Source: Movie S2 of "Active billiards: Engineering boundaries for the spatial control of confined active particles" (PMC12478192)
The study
The authors model how self-propelled particles distribute inside a container, given its shape and how particles leave its edges. They test the model with the swimming, light-sensitive, single-celled alga Euglena gracilis (about 50 µm long, 10 µm wide) in arenas drawn with light.

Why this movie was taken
It is the recording used to measure swimming directions at light-dark edges. Cells are between two coverglasses 100 µm apart. A projector (470 nm, 0.4 µW/mm²) shines a bright rectangle with two dark circles inside; the circles were added to get more encounters at shallow angles. The edges are made of light only, not solid walls. Cells are imaged under red light at 1x. Bright-field images are background subtracted and inverted, so cells appear white; blue is a blended fluorescence image of the light pattern, and black is unlit. Single view, shown at 8x speed; no clock or scale bar visible.

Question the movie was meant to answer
What do cells do at a light-dark edge, and how do their swimming directions before and after compare?

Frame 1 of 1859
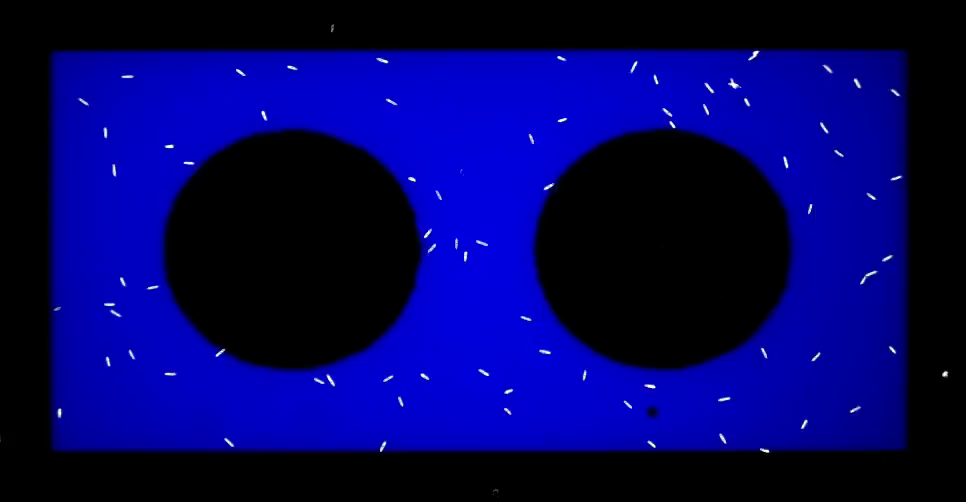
Each *Euglena* is a single cell that pulls itself forward with one beating flagellum, rolling about its long axis as it swims. Near the flagellar base, a photoreceptor organelle beside a pigmented eyespot lets the cell sense changes in blue light. In earlier work, a sudden drop in light triggers a step-down photophobic response: the flagellar beat changes, and the cell stops advancing and turns until it swims off on a new heading. Blue-light-activated adenylyl cyclase mediates the opposite, step-up response, but knockdown work suggests that step-down uses another, less certain receptor. The red imaging light should be nearly invisible to this system.

With no wall at the edges, any confinement must come from the cells' own behaviour. The experiment asks whether a cell's heading after an edge encounter depends on its heading before it, and the circles add shallow approaches.

The population already appears confined: nearly all of the several dozen cells lie in the lit region, while both circles are essentially empty. Most cells are elongated, as in normal swimming, and point in many directions, with no obvious shared heading. Several lie at edges, perhaps mid-response, but one frame cannot show turning. A compact, rounded cell sits in the outer dark, possibly an escapee that has stopped swimming.

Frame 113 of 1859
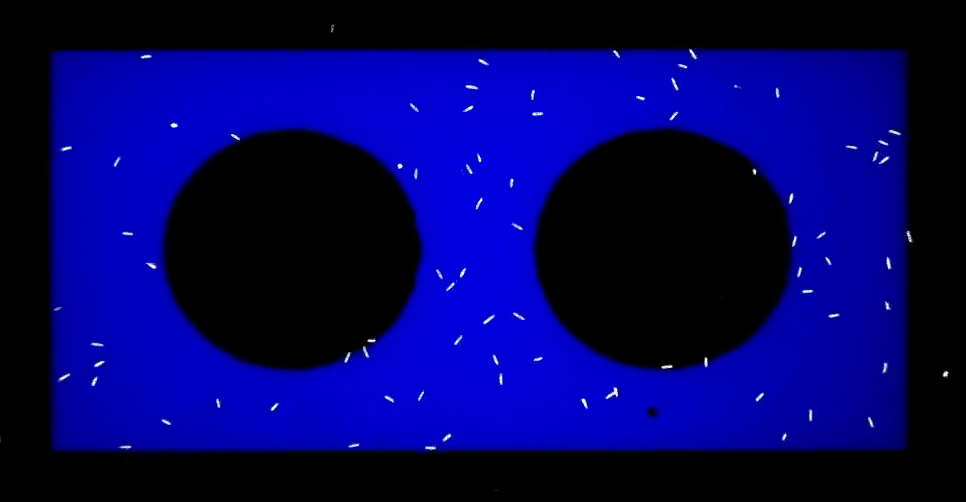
The population keeps itself confined while swimming: the free cells have completely rearranged, yet nearly all remain in the light. The circles make up over a quarter of the rectangle's area, so cells blind to blue should have entered by now, but their interiors stay empty throughout the interval. Cells appear only at the rims, or barely past them, like the one now just outside the rectangle's right side. This fits a response triggered by the drop in light: the photoreceptor must begin to darken before the cell can turn, so a slight overshoot is expected.

Two cells at the circle rims now look compact. They may be tipping out of the plane as they reorient, since the gap is deep enough for a 50 µm cell to stand on end, or they may have briefly contracted. Some cells can be followed all the way in and out of an edge. In the eighteen or so complete encounters so far, nearly all turned with the body centre no more than about half a body length past the edge. These are still too few to show a turning rule. The rounded cell in the outer dark has not moved, supporting the idea that it is not swimming.

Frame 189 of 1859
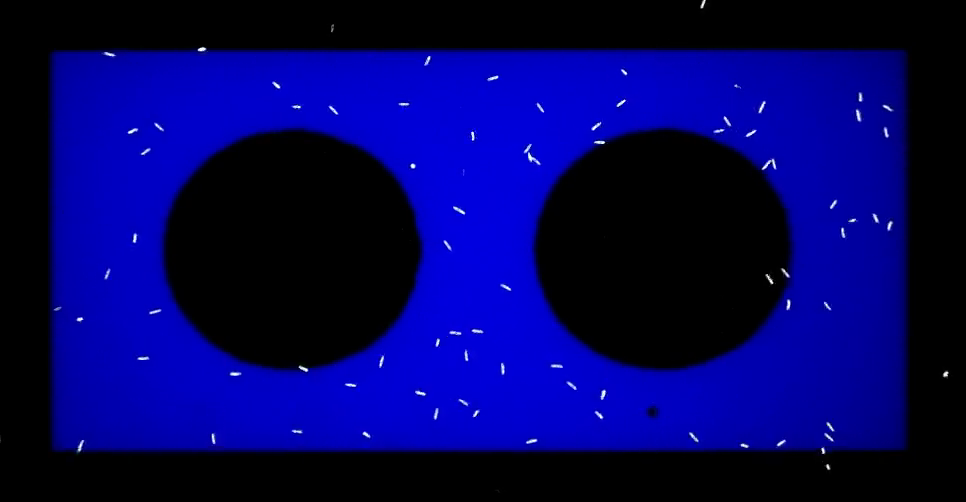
The light boundary is leaking slightly: most cells still turn back within about a body length of the edge, but a few now go further into the dark. One cell crossed the side above the right circle, changed orientation while gaining little ground, then swam outward and is now leaving the field. Another, just beyond the opposite side, has held nearly the same spot at several body angles, as expected of a cell turning without advancing. A third probably slipped over the right circle's rim and now lies about two body lengths inside, having also rotated, so that interior is no longer strictly empty.

These detours fit a response that reorients the cell without aiming it. Step-down tells the cell that light has dropped, not where the light is, so some turns probably end pointing outward; a weak or late response could look similar. The cell seen outside the rectangle's right side earlier is no longer in the dark there and has probably returned.

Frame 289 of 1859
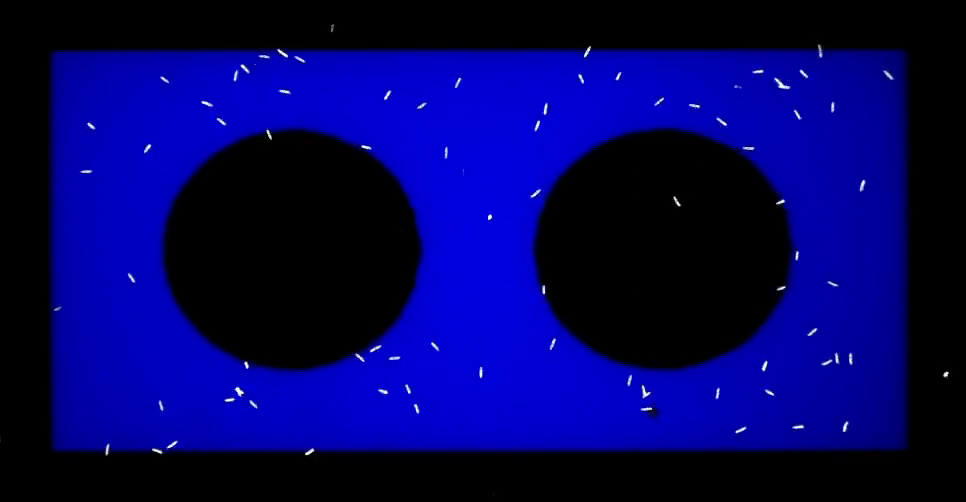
A cell that crosses the edge and comes through its turns in the dark can simply swim on. One cell inside the right circle, the same one noted there earlier, first lingered between about one and a half and three body lengths from the rim, moving in, back toward the rim and in again at changing body angles. It then set off on an almost straight diagonal, covering roughly ten body lengths at about the usual swimming speed, and has passed near the middle of the circle.

The lingering took place where the light was already gone, so the cell kept reorienting in uniform darkness after the drop was over. That fits a step-down response that outlasts its trigger: in held cells, the flagellum goes on switching at random between turning and swimming beats after a light change, and only slowly returns to steady swimming [PMC11588070]. The long straight run probably marks that return. Escape therefore seems to depend on which way the cell points when turning stops.

It remains an exception. The left circle stays empty beyond about a body length, and rim cells elsewhere go no deeper. The cell reorienting just outside the rectangle has gone from the dark there, probably back into the light. Meanwhile, a cell has come from beyond the field, swum steadily to the rectangle's upper side, and is now meeting the light without turning.

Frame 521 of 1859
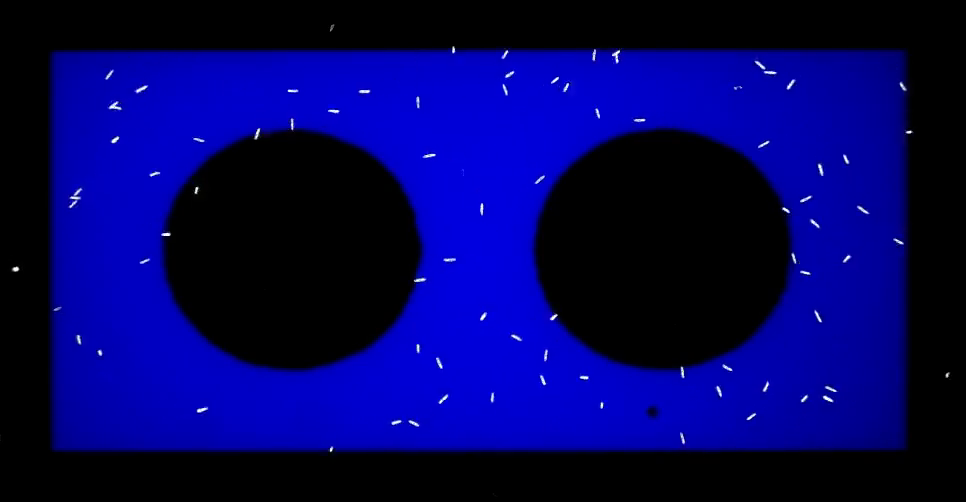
The cell that had swum across the right circle has left it and rejoined the lit population, so crossing into the dark is reversible. While still about five body lengths inside the circle, it stopped and shifted about within roughly a body length, came out of the pause turned by a little over a right angle, then swam to the nearby rim at about its usual speed. This is a second turn in uniform darkness, with no edge near, and probably a spontaneous one. In earlier work, held cells in darkness also switched at random to the turning beat [PMC11588070].

The step up at this dim intensity does not keep cells out. The newcomer that met the upper side at the start of the interval swam on into the light, and crossed nearly the whole rectangle with little turning.

The boundary still holds most cells. At the left circle, several now touch the rim, and one lies about a body length inside, perhaps mid-turn. Outside, a compact cell now lies about three body lengths beyond the rectangle's left side; it came in from beyond the field, so it is not an escapee. The motionless rounded cell stays put.

Across the hundred or so complete encounters so far, the heading a cell leaves with shows no detectable relation to the heading it arrived with.

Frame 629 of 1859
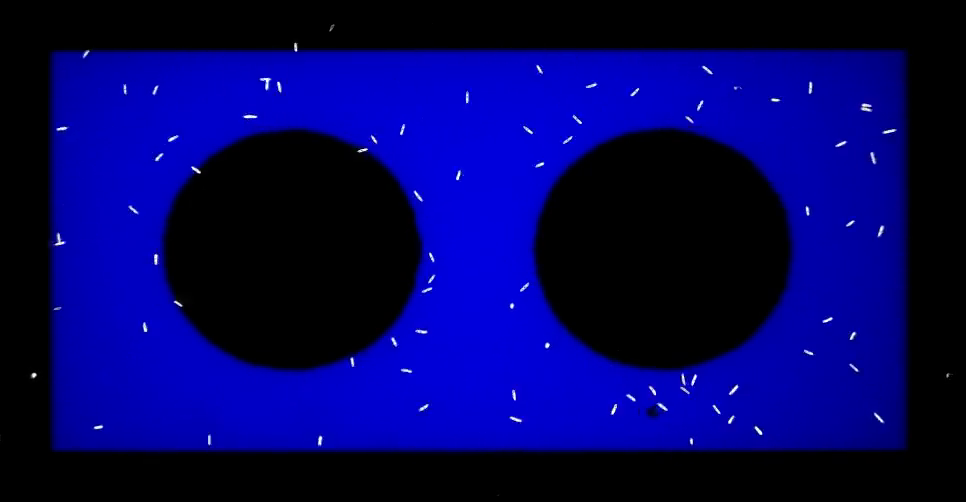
A cell that overshoots into the dark can recover by turning again. The one just inside the left circle drifted to almost three body lengths from the rim, swinging through large angles with little progress, then swam to the nearby rim and straight on into the light at ordinary speed. Both circles' interiors are now empty.

The cell beyond the rectangle's left side alternates between two states: compact and nearly stationary, then elongated and swimming several body lengths along the side, then compact and slow again. It came within about a body length of the light but did not enter. Because it had come from outside and stopped and started in darkness, its pauses cannot be a direct response to leaving the light and probably occur spontaneously. A compact cell at the right circle's rim also barely advanced. Compactness therefore seems to accompany slowing, though contraction and tipping end-on still look alike.

The faint cell just inside the left side never moves, so it is probably non-motile and should not count as an edge response.

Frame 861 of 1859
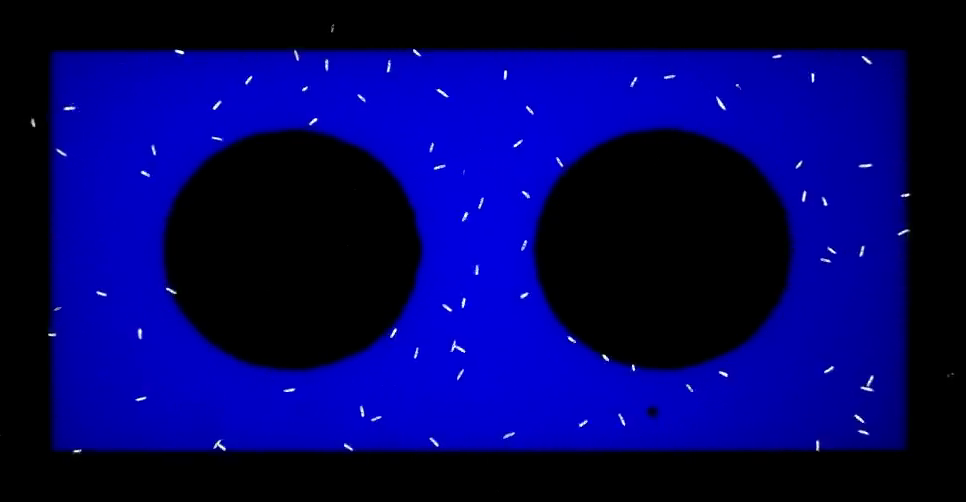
The lit population is mixing as well as staying confined. A dozen or so cells crowded into the strip below the right circle at the start of the interval have now spread out. Crowding that fades like this suggests chance traffic, perhaps prolonged where two nearby edges turn cells back and forth, rather than lasting attraction.

Leaks remain brief. At the left circle, cells went only about one to one and a half body lengths past the upper rim. Inside the right circle, one cell entered near the upper rim, wandered to about three body lengths deep, swam roughly parallel to the rim, then reversed in the dark and came back along nearly the same line to leave by the rim. With no edge beside it, that reversal fits continued or spontaneous turning. Both interiors are empty again.

The cell that had arrived beyond the rectangle's left side swam along it, closed on the light at a shallow angle and entered, again showing that this dim step up does not repel. The cell now lingering farther along that side is a different one: it swam out of the light there, and has moved away and back at changing angles.

The rounded object in the outer dark has faded in place without moving off. It did not resume swimming; the gradual loss probably comes from background subtraction.

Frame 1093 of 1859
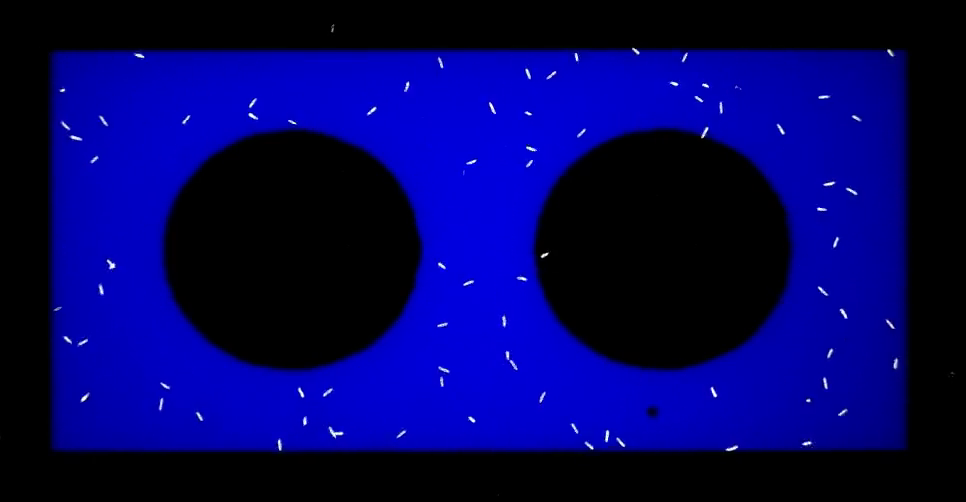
The light edges are still confining the population in a dynamic way: free cells keep swimming and reshuffling, yet there is no depletion of the lit region past the movie's midpoint. One cell went about three body lengths into the right circle from the side facing the other circle, turned back in the dark and left through the same rim. Another now sits just inside that rim. The cell lingering beyond the left side crept back and re-entered.

Arrivals also help to keep the lit region full. A cell entered the view from beyond the field below the rectangle, bent and turned, became compact for a moment, then elongated on a heading toward the light and swam straight across the lower side without a visible response. Light gained at this intensity therefore does not trigger the turn that light lost does.

Between the circles, cells gathered briefly by one rim, then mid-corridor, then by the other rim before thinning out, again suggesting chance traffic rather than attraction.

One compact cell now lies in the light several body lengths from any edge, so compactness alone should not be read as an edge response; spontaneous contraction or tipping could produce it.

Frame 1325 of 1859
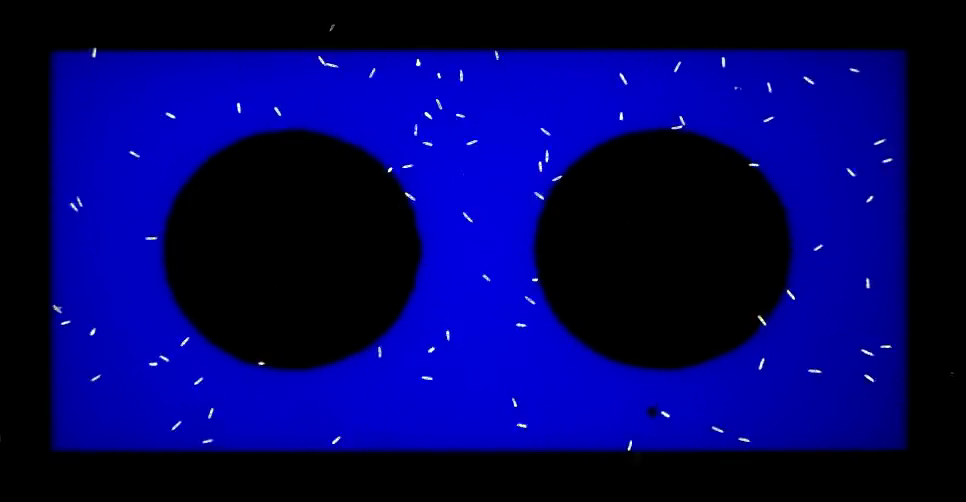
The cells' edge response still confines them without visible weakening: after another full reshuffle, both circle interiors are empty again, though eight to ten cells now touch the rims. So cells are reaching the circles but not getting deep. Their bodies lie at angles from nearly along the rim to steeply across it, so the circles do supply shallow contacts. In the fifty or so encounters followed in this interval, and in about three hundred so far, the outgoing heading shows no relation to the incoming one. The turn seems to erase the cell's earlier direction rather than reflect it.

The cell just inside the right circle moved to about two body lengths deep, turned and returned to the light. A cell seen about three body lengths beyond the rectangle's upper side was an arrival: it came in from beyond the field and swam into the light without a marked turn.

Light appears dimmer toward the rectangle's left and right ends, yet cells use those regions almost as densely as the brighter middle. If that shading is real rather than uneven imaging, it suggests that gradual dimming lets the sensory system adapt, whereas a sharp edge triggers turning.

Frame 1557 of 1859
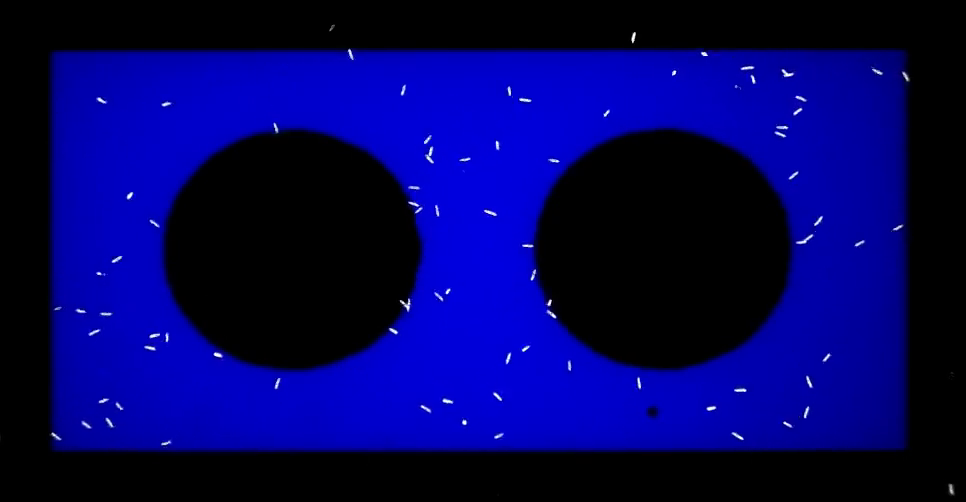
The step-down response still confines most of the population, and the few leaks show how differently an overshoot can end. At the left circle, one cell sat compact at the rim and crept slowly inward to about two body lengths, then elongated, sped up along a short path up to three body lengths deep, and returned to the rim farther along. It advanced little while compact, as in earlier recoveries, and took far longer than most cells do to get back.

At the lower right corner, several cells converged, some lying nearly along the sides. Two edges meet there, so a cell turned by one may soon meet the other. The corner then emptied, again suggesting transient traffic. One cell from that group slipped out, wavered just outside, turned from nearly parallel to the lower side to steeply across it, and is now about five body lengths from the corner, heading outward.

Beyond the upper side, traffic ran both ways. One cell came in from beyond the field and entered the light; another left the light, moved out with changing body angle and swam out of view. The cell now about a body length outside is also an arrival, swimming slowly toward the light. The fifty or so encounters followed in this interval again show no link between incoming and outgoing heading.

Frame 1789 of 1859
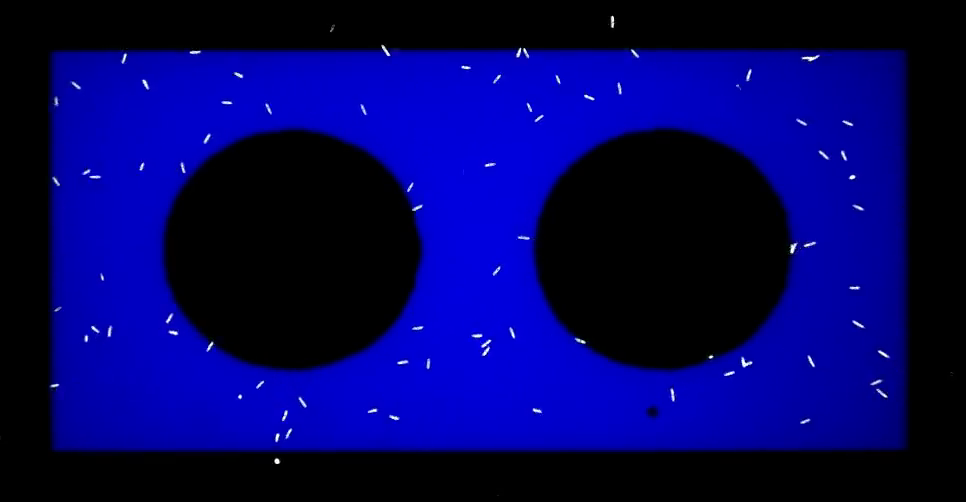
The cells' step-down response still holds nearly all of them in the light, but one cell shows almost no response at any edge. It is the newcomer that was approaching the upper side at the start of the interval. It swam into the light, entered the right circle near its upper rim, cut a nearly straight chord of about nine body lengths through the dark and came out by the rim facing the other circle, still on much the same heading. It swam at roughly two thirds of the usual speed in light and dark alike. It may have been a cell with weak light sensing or in a different physiological state. Inside a circle, any straight path meets light again; outside the rectangle, it may never do so.

Two cells outside show the slower outcome. One has lingered within about two body lengths of the lower side and is now compact. Another moved out past the upper side, then changed body angle with little net progress. Both fit prolonged reorientation or pausing. A further cell came from beyond the field near the lower left corner and swam into the light.

The left circle stays empty beyond its rim. In the encounters followed here, outgoing headings are again unrelated to incoming ones.

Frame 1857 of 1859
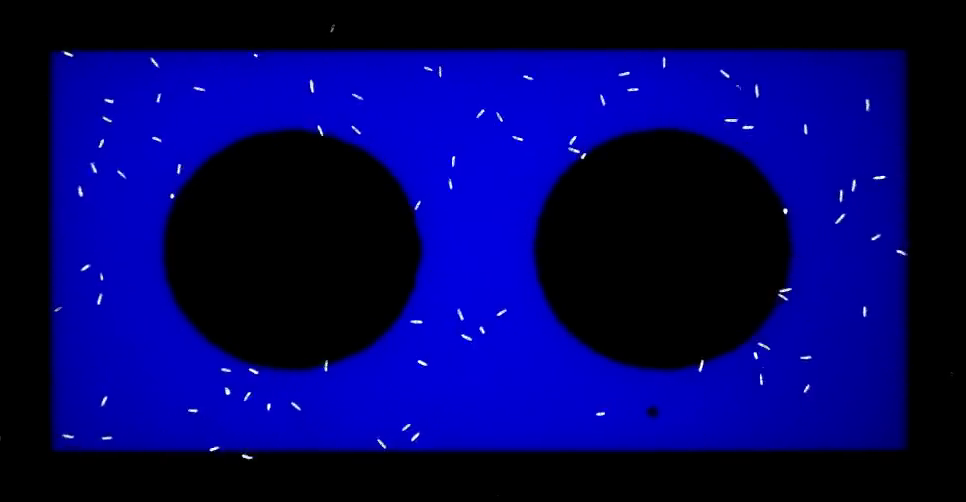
The cells' step-down response keeps them confined to the end of the recording, and in this interval no cell is seen deep in either circle. Two overshoots were recovered. The cell past the upper side came back to the edge in a compact form and then vanished from the dark, while the one lingering below the lower side crept to that edge, elongated and swam back into the light.

A cell near the same stretch of edge shows a slow crossing. It was compact just inside, sat on the edge, elongated steeply across it, and now lies nearly along the side just outside, having gained only about two body lengths. That fits reorientation without much advance. Compact cells now sit at both circles' rims.

A faint cell in the dark beyond the upper side has not moved either, so, like the one just inside the left side, it is probably non-motile.

Overall, the movie shows leaky, behavioural confinement. Cells stop advancing at the edge and turn, and over some four hundred complete encounters the direction they leave in does not depend measurably on the direction they came from.

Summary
Each *Euglena* swims with one flagellum and monitors blue light with a photoreceptor beside its eyespot. In earlier work, a sudden drop in dim light switches the flagellum from a swimming to a turning beat [PMC11588070]. Repeated along a light edge, this response can confine cells without walls.

Times here are frame numbers. From frame 1 to 1857, the cells reshuffled continually, yet about 75 to 78 objects, nearly all of them swimming cells, stayed lit throughout. The circles occupy over a quarter of the rectangle, but cells were deeper than two body lengths in only about 3% (left) and 13% (right) of sampled frames. Confinement leaked: a cell wandered through the right circle (173–349), others recovered from the left circle (about 513–581 and 1413–1545), and a few swam out of the field (189, about 1445, 1561). At least seven cells came in from beyond the field (first seen at 265, 493, 913, 1241, 1357, 1533, 1669), and all seven entered the light, so the step up does not repel them. Crowds between and below the circles dispersed, suggesting chance traffic. A rounded object in the outer dark faded in place, probably through background subtraction.

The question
Cells that reach a light-dark edge slow to about half speed and turn almost on the spot. In 80% of 414 encounters that could be followed in and out, the body centre at its farthest point was within about a third of a body length of the edge, so the front end had probably just met the dark. About 1% went more than a body length beyond and came back in this simple way; the long excursions above are additional.

The headings before and after are essentially unrelated (rank correlation 0.03, 95% interval −0.06 to 0.12). This holds when only the 186 encounters with no neighbour nearby are used. Over a similar time away from edges, cells keep their heading (median change 18°), so the loss of memory belongs to the edge. Outgoing headings spread broadly around straight back into the light, about half within 30° of it, much as a randomising turn would give. Mirror-like reflection is ruled out as the general rule. Among the 72 shallowest approaches, 62% left forward along the edge, so a weak memory at grazing angles remains possible. The companion circular arena (Movie S3) gives the same result in about 670 encounters (correlation −0.02), though with few shallow approaches.

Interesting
1. Cells kept turning well inside darkness, where no edge was present (189–233, 301–317, 757). Between one and four body lengths deep, sharp turns were several times as frequent as in the lit interior. A lasting step-down response and random beat switching, both reported in held cells [PMC11588070], could each explain this and would help a lost cell find light again. I am moderately sure. Test: compare turning rates in long uniform darkness with those at increasing times after a step down.

2. Cells used the dimmer left and right ends of the rectangle almost as densely as the bright middle. Sensory adaptation may let gradual dimming pass while sharp drops trigger turns. My confidence is low, because the shading may be an imaging effect. Test: measure the projected light, then vary edge width at fixed contrast.

3. One slow cell swam from outside into the light, across the right circle and out again on nearly one line (1533–1825). It may lack a working step-down response, so some leaks could reflect differences between cells rather than chance. My confidence is low, from a single cell. Test: follow individuals through many encounters and ask whether the same cells always cross.

